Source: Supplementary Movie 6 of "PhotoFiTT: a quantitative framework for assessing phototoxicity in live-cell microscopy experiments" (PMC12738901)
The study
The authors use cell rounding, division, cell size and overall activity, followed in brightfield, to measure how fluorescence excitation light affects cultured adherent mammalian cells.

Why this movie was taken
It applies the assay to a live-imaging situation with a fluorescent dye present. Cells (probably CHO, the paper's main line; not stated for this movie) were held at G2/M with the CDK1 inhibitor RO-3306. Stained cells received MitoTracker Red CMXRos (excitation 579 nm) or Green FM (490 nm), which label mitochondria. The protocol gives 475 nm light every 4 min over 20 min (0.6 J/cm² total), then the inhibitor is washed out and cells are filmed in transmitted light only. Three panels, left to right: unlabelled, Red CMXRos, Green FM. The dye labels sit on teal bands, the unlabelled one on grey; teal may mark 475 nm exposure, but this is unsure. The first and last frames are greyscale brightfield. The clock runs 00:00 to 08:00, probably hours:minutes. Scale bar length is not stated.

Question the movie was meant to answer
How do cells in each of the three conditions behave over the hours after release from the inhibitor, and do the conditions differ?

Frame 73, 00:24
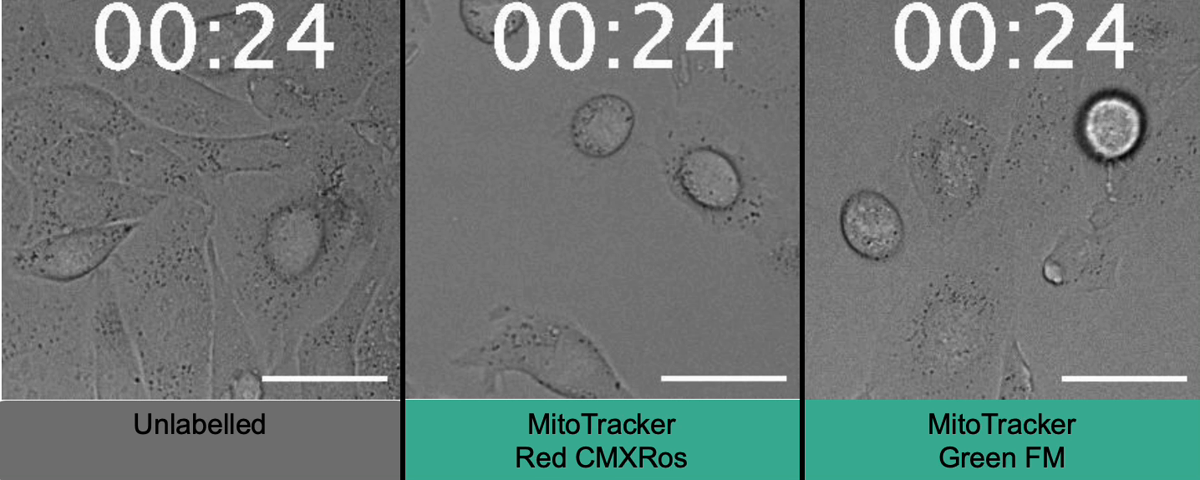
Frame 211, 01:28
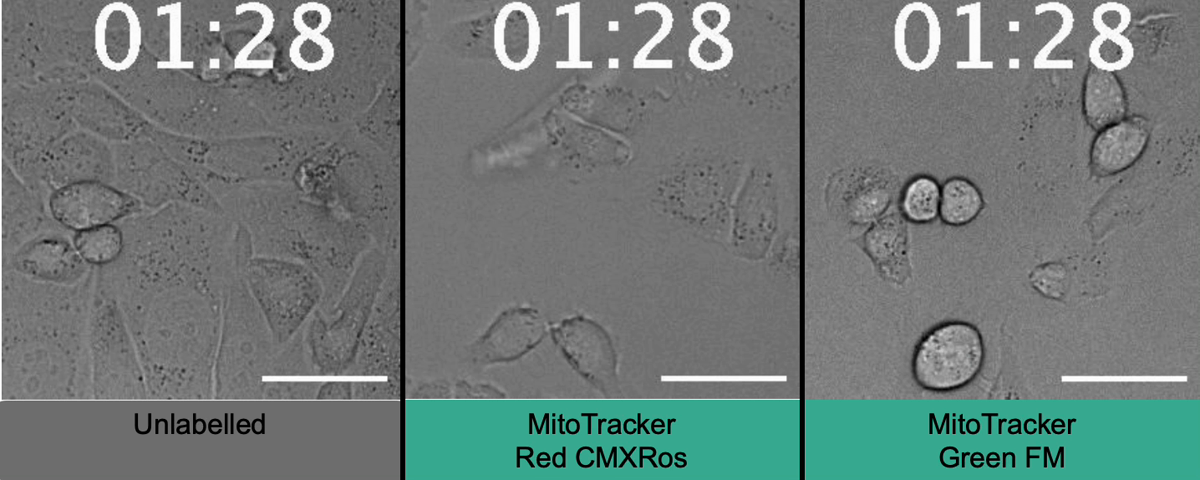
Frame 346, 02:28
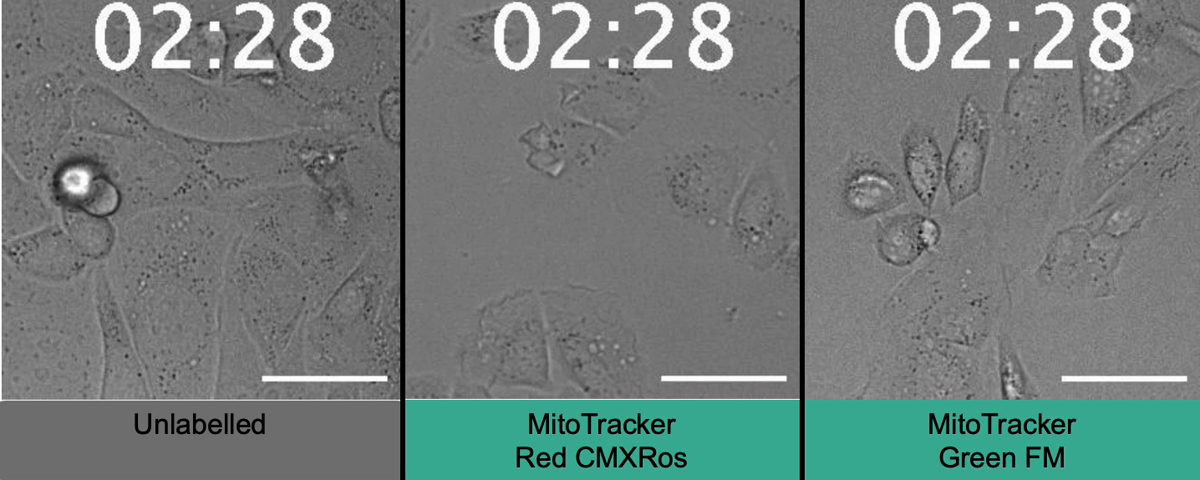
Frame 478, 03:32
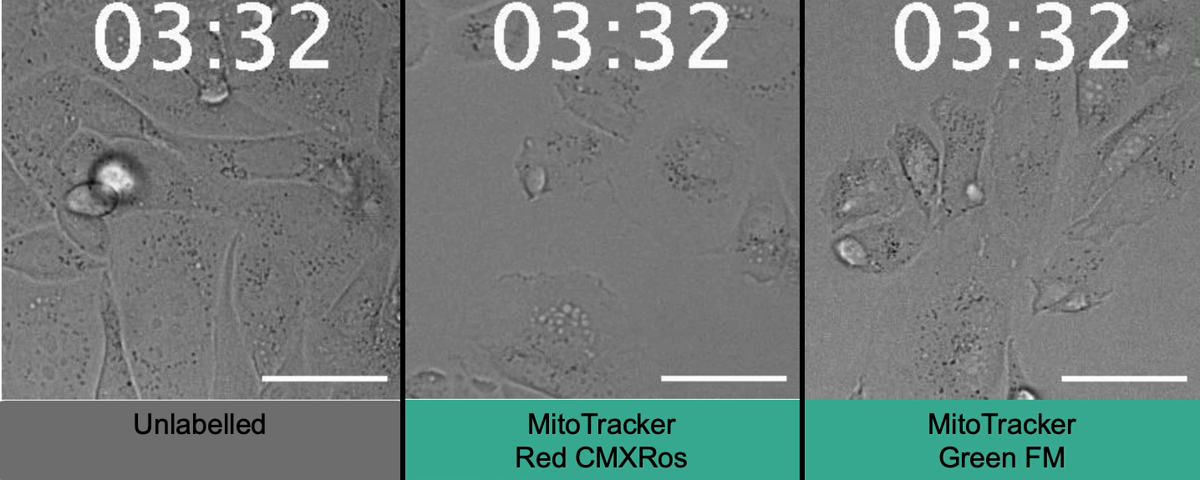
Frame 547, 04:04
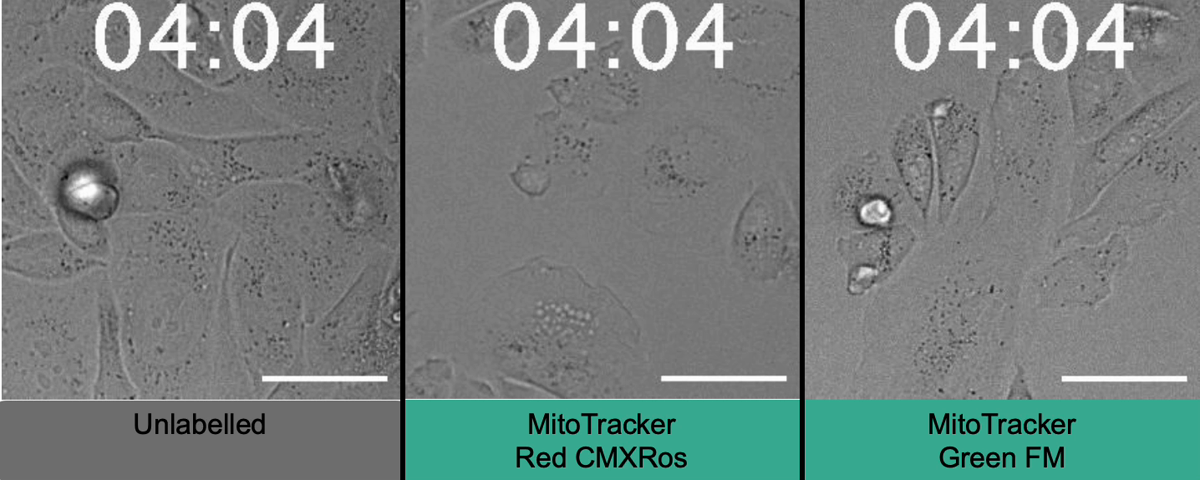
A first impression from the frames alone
The metaphase plate seems to turn out of view before a division that stacks one daughter on top. Seen: a straight band crosses the round cell at 01:40 and is still faintly visible at 01:56, as expected for a plate viewed edge-on with the spindle lying flat. At 02:08 the band is no longer clear. By 02:24 one daughter is in focus and the other is bright, blurred and raised, and the daughters lie on a different axis from the one the band predicted. Known: mitotic spindles can be tilted by weak substrate adhesion or by packed neighbours. Inference: the spindle may have rotated and tilted late, so division rather than later squeezing lifted the daughter. This would explain why it never gained a foothold. The band may instead have disappeared simply because anaphase began, and the daughter may have been displaced after division.

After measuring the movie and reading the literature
Dividing cell splits sideways, then one daughter rises
In one unlabelled cell the presumed chromosome plate stayed edge-on until shortly before the cell split into two daughters lying side by side, and one daughter then went steadily out of focus over about 20 minutes; the movie does not show the spindle tipping on end, but without depth images it cannot rule out a small tilt.

The deciding tests, a z-stack and labelled chromosomes, do not exist for this movie, so what follows concerns one cell and rests on focus proxies.

A late-dividing unlabelled cell ends with one daughter above the other. The first reader proposed that its metaphase plate turned out of view and division itself stacked the daughters. I stepped through every acquired image.

The presumed plate is nearly vertical from 01:40 to 01:52, leans to about 80° at 01:56 and 66-69° at 02:00, where it is sharpest, fades at 02:04 and is lost at 02:08. The cell is furrowed at 02:12. Anaphase alone could explain the loss.

The division axis at 02:12 is -20°, within 1-4° of the perpendicular to the 02:00 band but 20° from the earlier band and 23-26° from the weak 02:04 fit. This match is weak evidence: among two usable controls the axis was 6-17° off in one and about 30° off in the other. The different axis noted by the first reader belongs to 02:24-02:28, after the pair had turned to -27 to -32°.

At first furrow the cores are close in brightness (30 and 28, or 32 and 24 with larger cores), and the daughters are about one diameter apart, with side-by-side outlines at 02:16. The perched daughter then brightens to 110 by 02:32 while its sister stays at 14-19. Visible overlap starts at about 02:20. This is closer to the stated refutation than to the proposal.

Two measurements count the other way. The halo is already wider on the future raised side at 02:12 (6 against 4 px), and the gap at 02:16 (38-39) exceeds that in 7 of 7 comparison divisions (1-16). A small initial tilt therefore remains possible. One Green cell with the same halo asymmetry nevertheless ended with both daughters spread.

A raised-looking daughter appears in one pair of Movie 3's unexposed panel, where brightness swung from 75 to 11, back to 46, then 10, and transiently in one pair of Movie 4. Lasting perching was seen only here: the daughter is still rounded at 08:00.

Fig. 3 and Fig. S2, with the text searched, report timing, counts and activity, not orientation or perching. The nearest paper opened, PMC4949487, already describes adhesion-linked tilt and unequal daughter height. What remains is a single example.

Verdict: the sequence is real, the interpretation is not supported. A near-planar split followed by displacement is likeliest (about 0.6). Its cause is untested.

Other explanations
A. Moderate out-of-plane tilt arising at 02:04-02:08 which itself lifted one daughter (first reader). For: the band fades, halo asymmetry at first furrow, rapid brightness gap by 02:16. Against: near-equal cores at 02:12, near one daughter diameter of projected separation, continuing rise after 02:16. About 0.28.
B. Steep tilt giving direct stacking. For: final appearance only. Against: side-by-side daughters at 02:16. Under 0.05.
C. Optical effect without real height difference (lensing, focus drift). For: rounding brightens cells, and the Movie 3 pair's brightness fluctuates. Against: outlines overlap after 02:20, sister (14-19) and background mean (114-116) are steady, and the daughter later slides over its sister. About 0.05.
D. Phototoxic or dye effect. The panel is unlabelled, and a raised-looking daughter also occurs in 1 pair of a 0 J/cm2 panel. Under 0.05.

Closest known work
Nearest, PMC4949487 (opened, passages): focal adhesions set 3D spindle tilt in HeLa and MDCK (HeLa mean 9.7° on high against 5.5° on low fibronectin), and one anaphase daughter can be shorter with larger adhesions. Same: unequal daughter height, small tilt. Differs: 3D fluorescence and many cells, no late lifting or perching; stronger adhesion increased tilt, contrary to the first reader's assumption. Left as new: only one brightfield example of a near-planar split followed by lasting perching, cause untested.
PMC4696517 (opened, passages): confined mitotic cells escape upward; trapped ones misorient spindles. Differs: micropillars, no single perched daughter.
PMC4323648 (opened, passages): ILK knockdown raises spindle angle from 4.8° to 16.0° in HeLa. Differs: molecular perturbation.
PMC4169663 (opened, passages): review of misoriented spindles and anaphase machinery. Differs: no such case.
PMC4958339 (not opened, abstract): fly wing-disc metaphase angles do not reliably predict division orientation.
PMC12193269 and PMC4786777 (not opened, abstracts): shape, force and integrin control of spindle orientation.

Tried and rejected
Pixel-threshold segmentation of daughters mixed rim and core; replaced by hand-placed cores and halo profiles. R_right halo values touch the panel border (min 0) and were not used. Band fits of the left unlabelled cell were unstable (R 0.15-0.18 at 00:52-00:56), so its band loss before a flat division is by eye only. Band-versus-axis controls were mixed: Green middle 6-17° off, Red left about 30° off; my earlier draft left out the Red cell. The Green middle band also drifted 71 to 81° in 8 min, so in-plane drift is not special to the focal cell. The Movie 3 pair was not a simple early lift and recovery: raised against sister 75/3 at first furrow, 11/12 about 12 min later, 46/14 at 01:08, 10/17 by about 01:20. Movie 4 and 5 divisions were judged by eye. Absolute tilt was not computed because defocus is uncalibrated.

